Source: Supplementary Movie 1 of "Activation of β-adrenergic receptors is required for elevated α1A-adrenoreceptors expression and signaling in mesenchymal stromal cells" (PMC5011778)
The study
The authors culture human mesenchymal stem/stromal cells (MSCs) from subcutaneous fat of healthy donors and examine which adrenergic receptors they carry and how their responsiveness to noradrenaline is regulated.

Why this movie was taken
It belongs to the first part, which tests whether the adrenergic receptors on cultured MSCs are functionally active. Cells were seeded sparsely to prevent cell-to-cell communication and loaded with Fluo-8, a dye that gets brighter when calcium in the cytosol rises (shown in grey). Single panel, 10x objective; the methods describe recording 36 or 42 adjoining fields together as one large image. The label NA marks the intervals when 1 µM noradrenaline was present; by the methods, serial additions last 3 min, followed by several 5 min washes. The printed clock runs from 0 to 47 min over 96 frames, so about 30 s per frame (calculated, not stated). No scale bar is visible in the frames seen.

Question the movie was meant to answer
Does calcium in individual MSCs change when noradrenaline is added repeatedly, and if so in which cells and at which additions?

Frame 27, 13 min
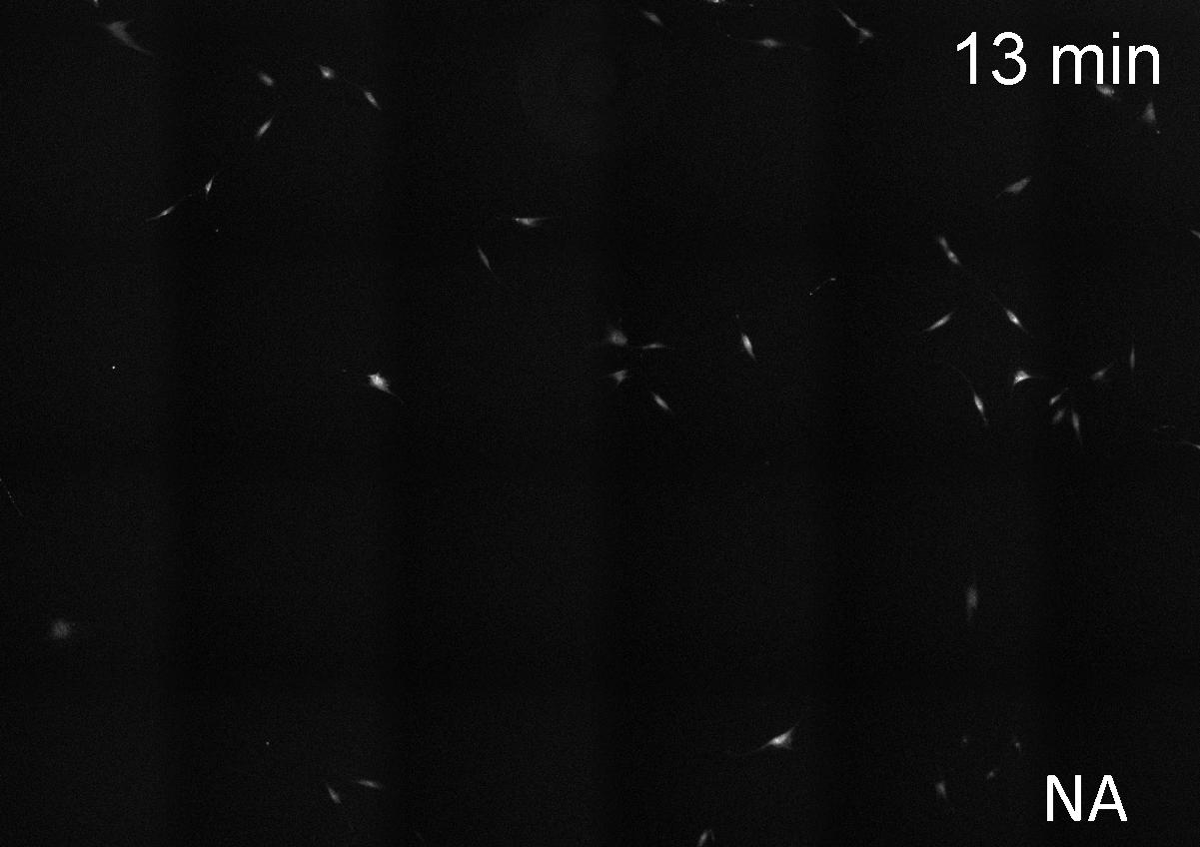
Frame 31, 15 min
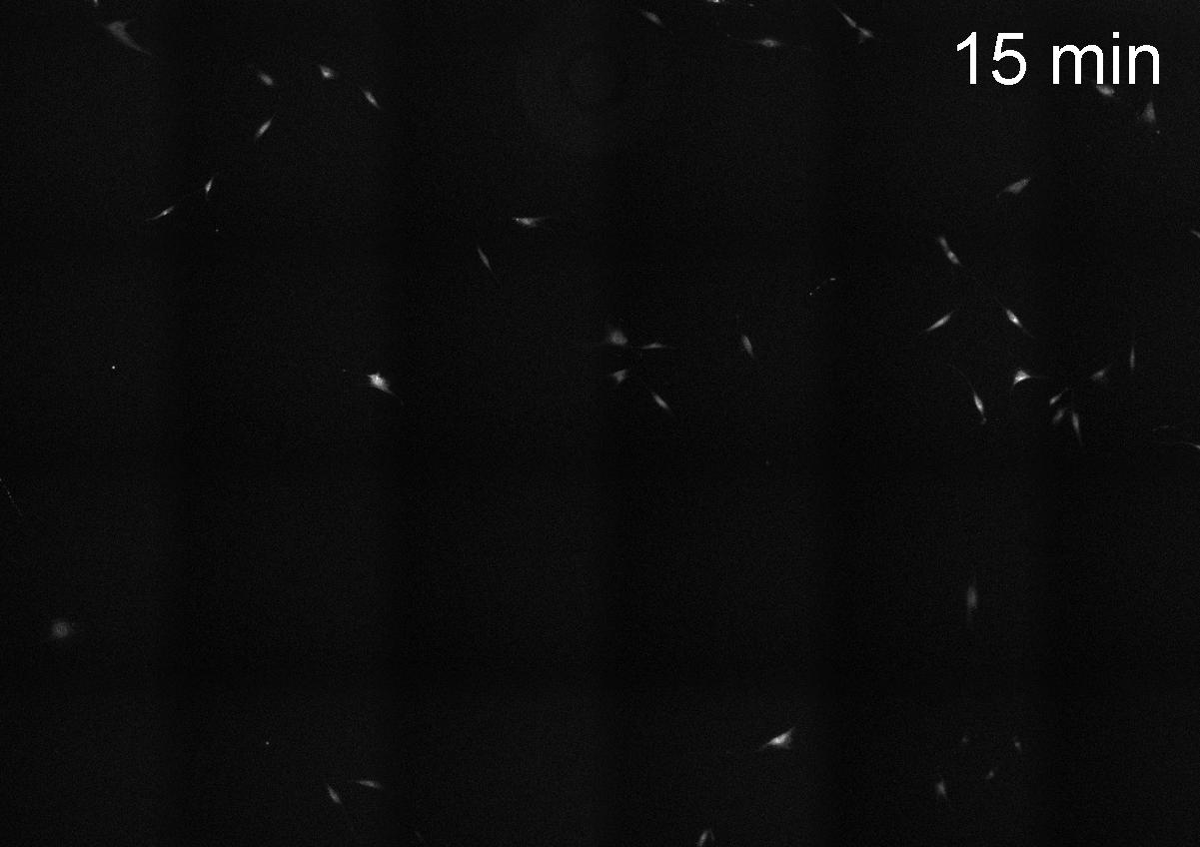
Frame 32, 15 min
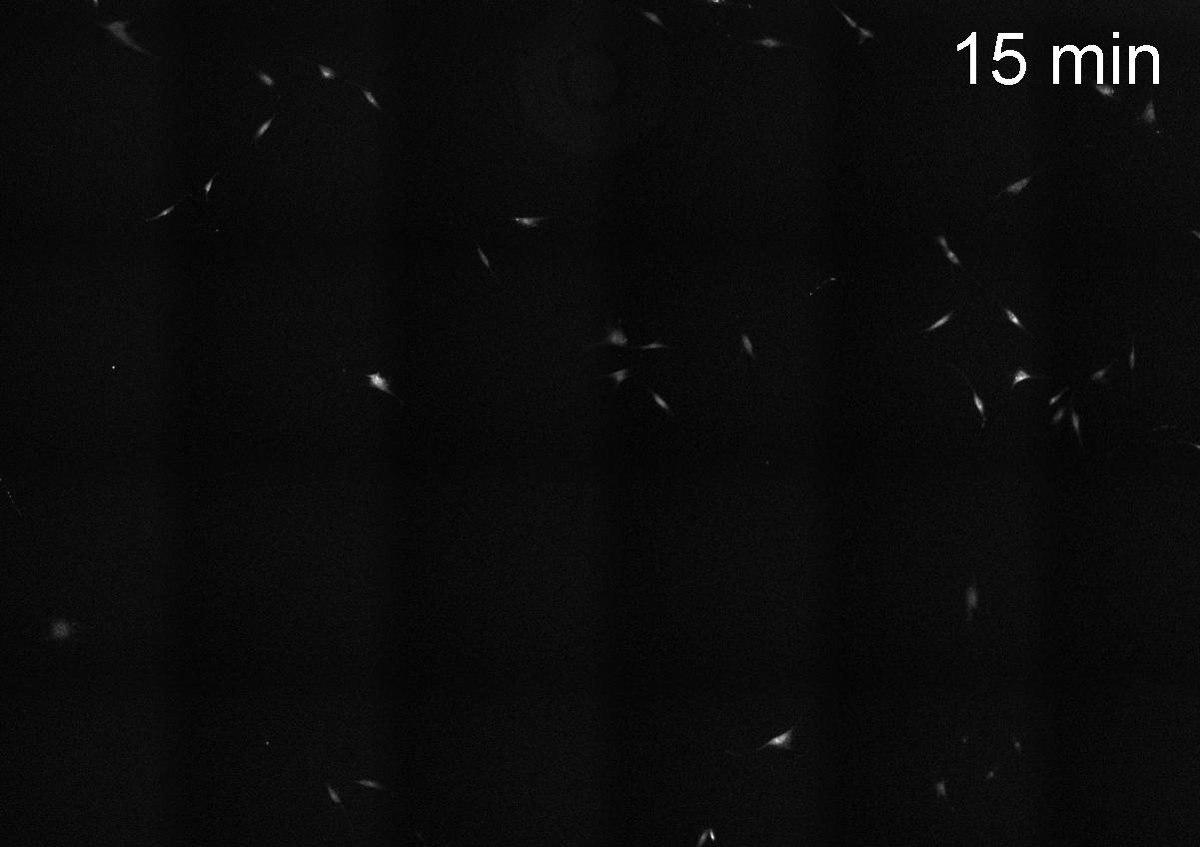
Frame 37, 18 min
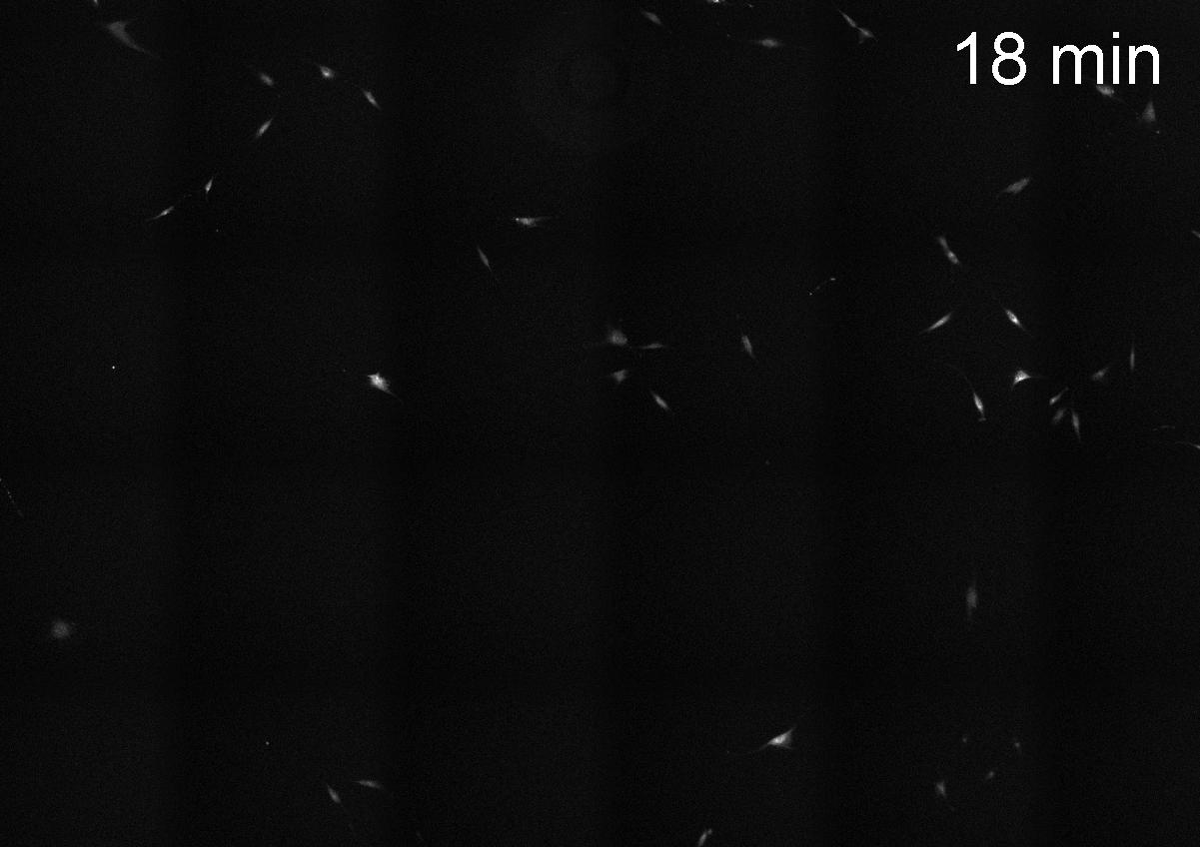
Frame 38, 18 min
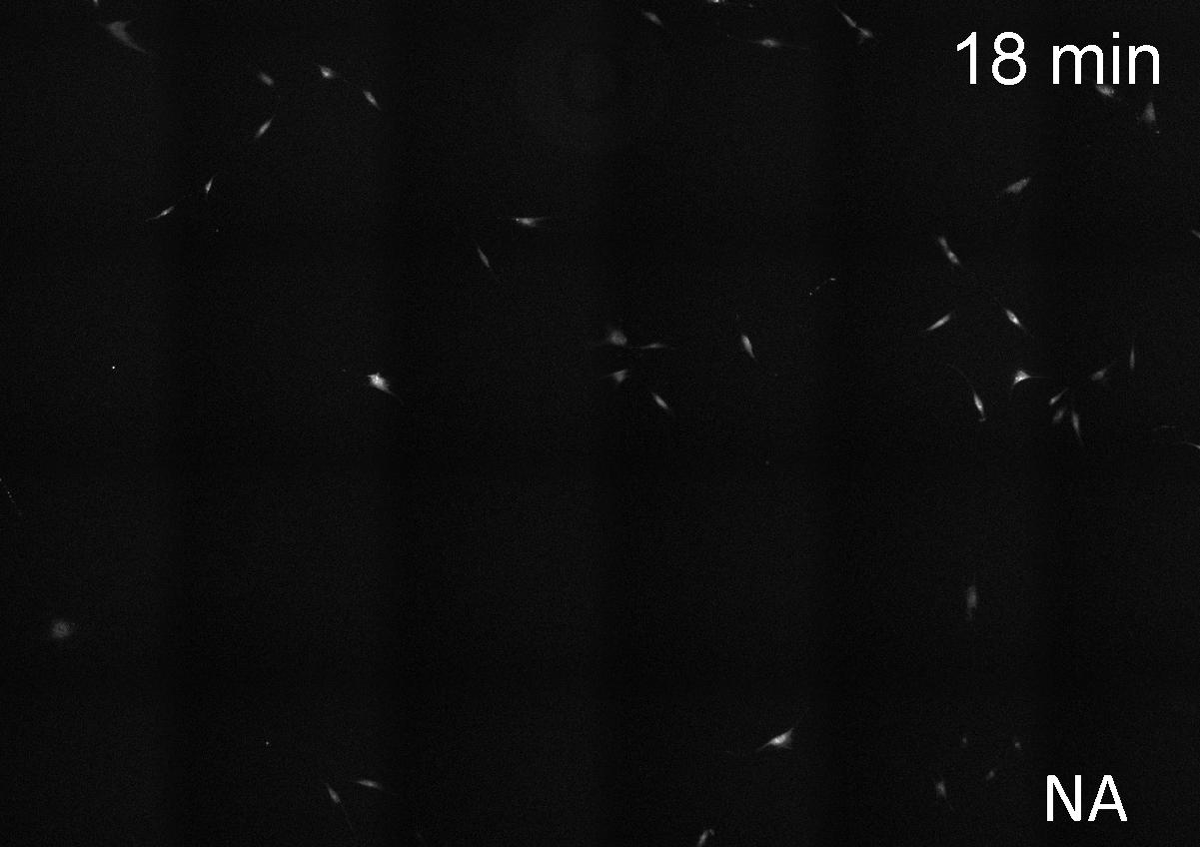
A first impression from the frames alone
Calcium signal confined to one process just before that process collapses, with no drug present. Seen: between frames 31 and 32 a barely visible folded process becomes much brighter than its own body, which does not change. It is shorter and dimmer by frame 33 and then collapses to a bead at the tip. No NA is present and neighbouring cells hold still. Established: local calcium can drive actomyosin contraction and adhesion release, and stretch can open calcium channels. Inference: calcium may be compartmentalised in the process and linked to its detachment. A single-dye brightening of a thickening process could also be gathered dye or movement into focus.

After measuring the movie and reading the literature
Stromal cell arm flashes during a wash
In one of about 45 human fat-derived stromal cells, a thin arm flashed about six-fold in a calcium dye and then pulled in while the cell body barely changed; the flash came as the liquid over that cell was being changed, so it may well be a mechanical disturbance, which was not tested.

What cannot be decided: this is one movie with one dye at about 30 s per frame, no wash-only control and no companion movies. Cause and mechanism are untested.

What is seen: in 1 of about 45 stromal cells, at the lower edge, a thin folded process is barely visible for the first fourteen minutes. In frame 32 it becomes brighter than its own body, dims and shortens in 33, merges with the body by 35 and remains as a bead. Its summed light rises 5.8-fold, 37 standard deviations, and returns to its former level. The body does not flash, though it can: at frame 74 the whole cell lights up. It does rise slightly, about 4% at the flash and 10% afterwards, on an existing upward drift. Gathered dye would not raise and then restore total light, and simple refocusing is unlikely; a transient calcium rise in the process is the simplest inference.

What the first reader missed is that the drug-free gap is the washing period. Faint background jumps and steps mark liquid exchange. One occurs in this cell's own field at frame 31, with a step across the image at 32. The process had also flipped at the first drug addition, without a flash.

A second cell gives partial support. At frame 59, one frame after such a jump in its own field, its left process and near half brighten while the far side stays at baseline, and the process then curls up. But its body took part, so confinement is 1 of 2. This first cell's whole-cell transient at frame 74 also falls on a wash start.

Evidence against a wash cause is real. Only 4 of 150 wash-period object-jump pairs were followed by an event, and these are 3 distinct events. Exchanges fill a third of all frames, so the coincidences alone have a chance near 0.04. The second cell also fired at frame 15, in noradrenaline, with no detected exchange.

I still favour a mechanical jolt to a loosely attached process, at about 60%; a self-generated signal driving retraction is the main rival. The paper does not report it. The kind is known: pulling a human MSC raises calcium near the pull, and the same laboratory later warned that medium changes trigger mechanosensitive signals in this assay. What is left is one example of confinement to a process that then recoils, and a caution that events at solution changes need a wash-only control.

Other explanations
1. Self-generated local calcium signal that drives retraction, wash timing accidental (about 20%). For: flash is sampled before shortening; most exchanges evoke nothing; cells here also fire in quiet spells; calcium entry promotes adhesion disassembly (PMC7159923). Against: exchange in the same field one frame before. Order within 30 s is not resolved.
2. Membrane tear with calcium entry and resealing: a subtype of the best explanation, not separable. Against a large tear: summed light afterwards equals that before (846 v 835).
3. Gathered dye in a thickening process (about 5%). Against: total light rises 5.8-fold and returns, and the body loses nothing.
4. Moving into focus or lifting (about 7%). Against: width unchanged 31 to 32, no shift; defocus roughly conserves summed light. Not excluded: no focus reference or volume dye.
5. Bright debris washed onto the process (about 7%). For: happens at a wash. Against: it overlays the earlier shape, then dims and shortens with it.
6. Illumination, saturation or encoding artefact (about 1%). Against: local background changes by under 2 grey levels, process by over 200.

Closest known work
Nearest: PMC4203723 (opened by keyword passages): pulling a human MSC raises calcium near the probe, needs external calcium, then spreads. Same cell class and local onset; differs: controlled pull, FRET sensor, no process collapse in the passages read.
PMC10847780 (opened by passages): same laboratory and assay, warns that medium changes activate mechanosensitive receptors. Same presumed trigger; no confined flash in the passages read.
PMC4337650 (opened by passages): laser-tweezer force evokes calcium signals in human MSCs via TRPM7 and cytoskeleton; no process.
PMC3203865 (opened by passages): local vibration gives local or global calcium responses in endothelial cells.
PMC6685976 (opened by passages): confined Piezo1 flickers from cell traction, no external force.
PMC7159923 (opened by passages): calcium entry promotes adhesion disassembly at retracting edges; supports rival 1.
PMC5390003 (search listing only): fibroblast retraction with calcium signalling after 12(S)-HETE.
Left as new: one example of a flash confined to one MSC process that then recoils.

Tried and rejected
Gathered dye; drift; saturation; global illumination (wrong sign in frame 32). First areas for the second cell (y 683-715) missed it; repeated at y 615-660. Do exchanges in general evoke events? Mostly not: 4 of 150 wash-period object-jump pairs, 3 distinct events. The jump detector is partly contaminated by cell glow (e.g. frame 15 in the second cell) and counts the NA label. A scan for processes that collapsed without a flash was too crowded by drug responses and bleaching to give a rate, so whether flashes predict collapse was not established. My first draft said the second cell behaved alike and gave the body as unchanged; both are narrowed here.

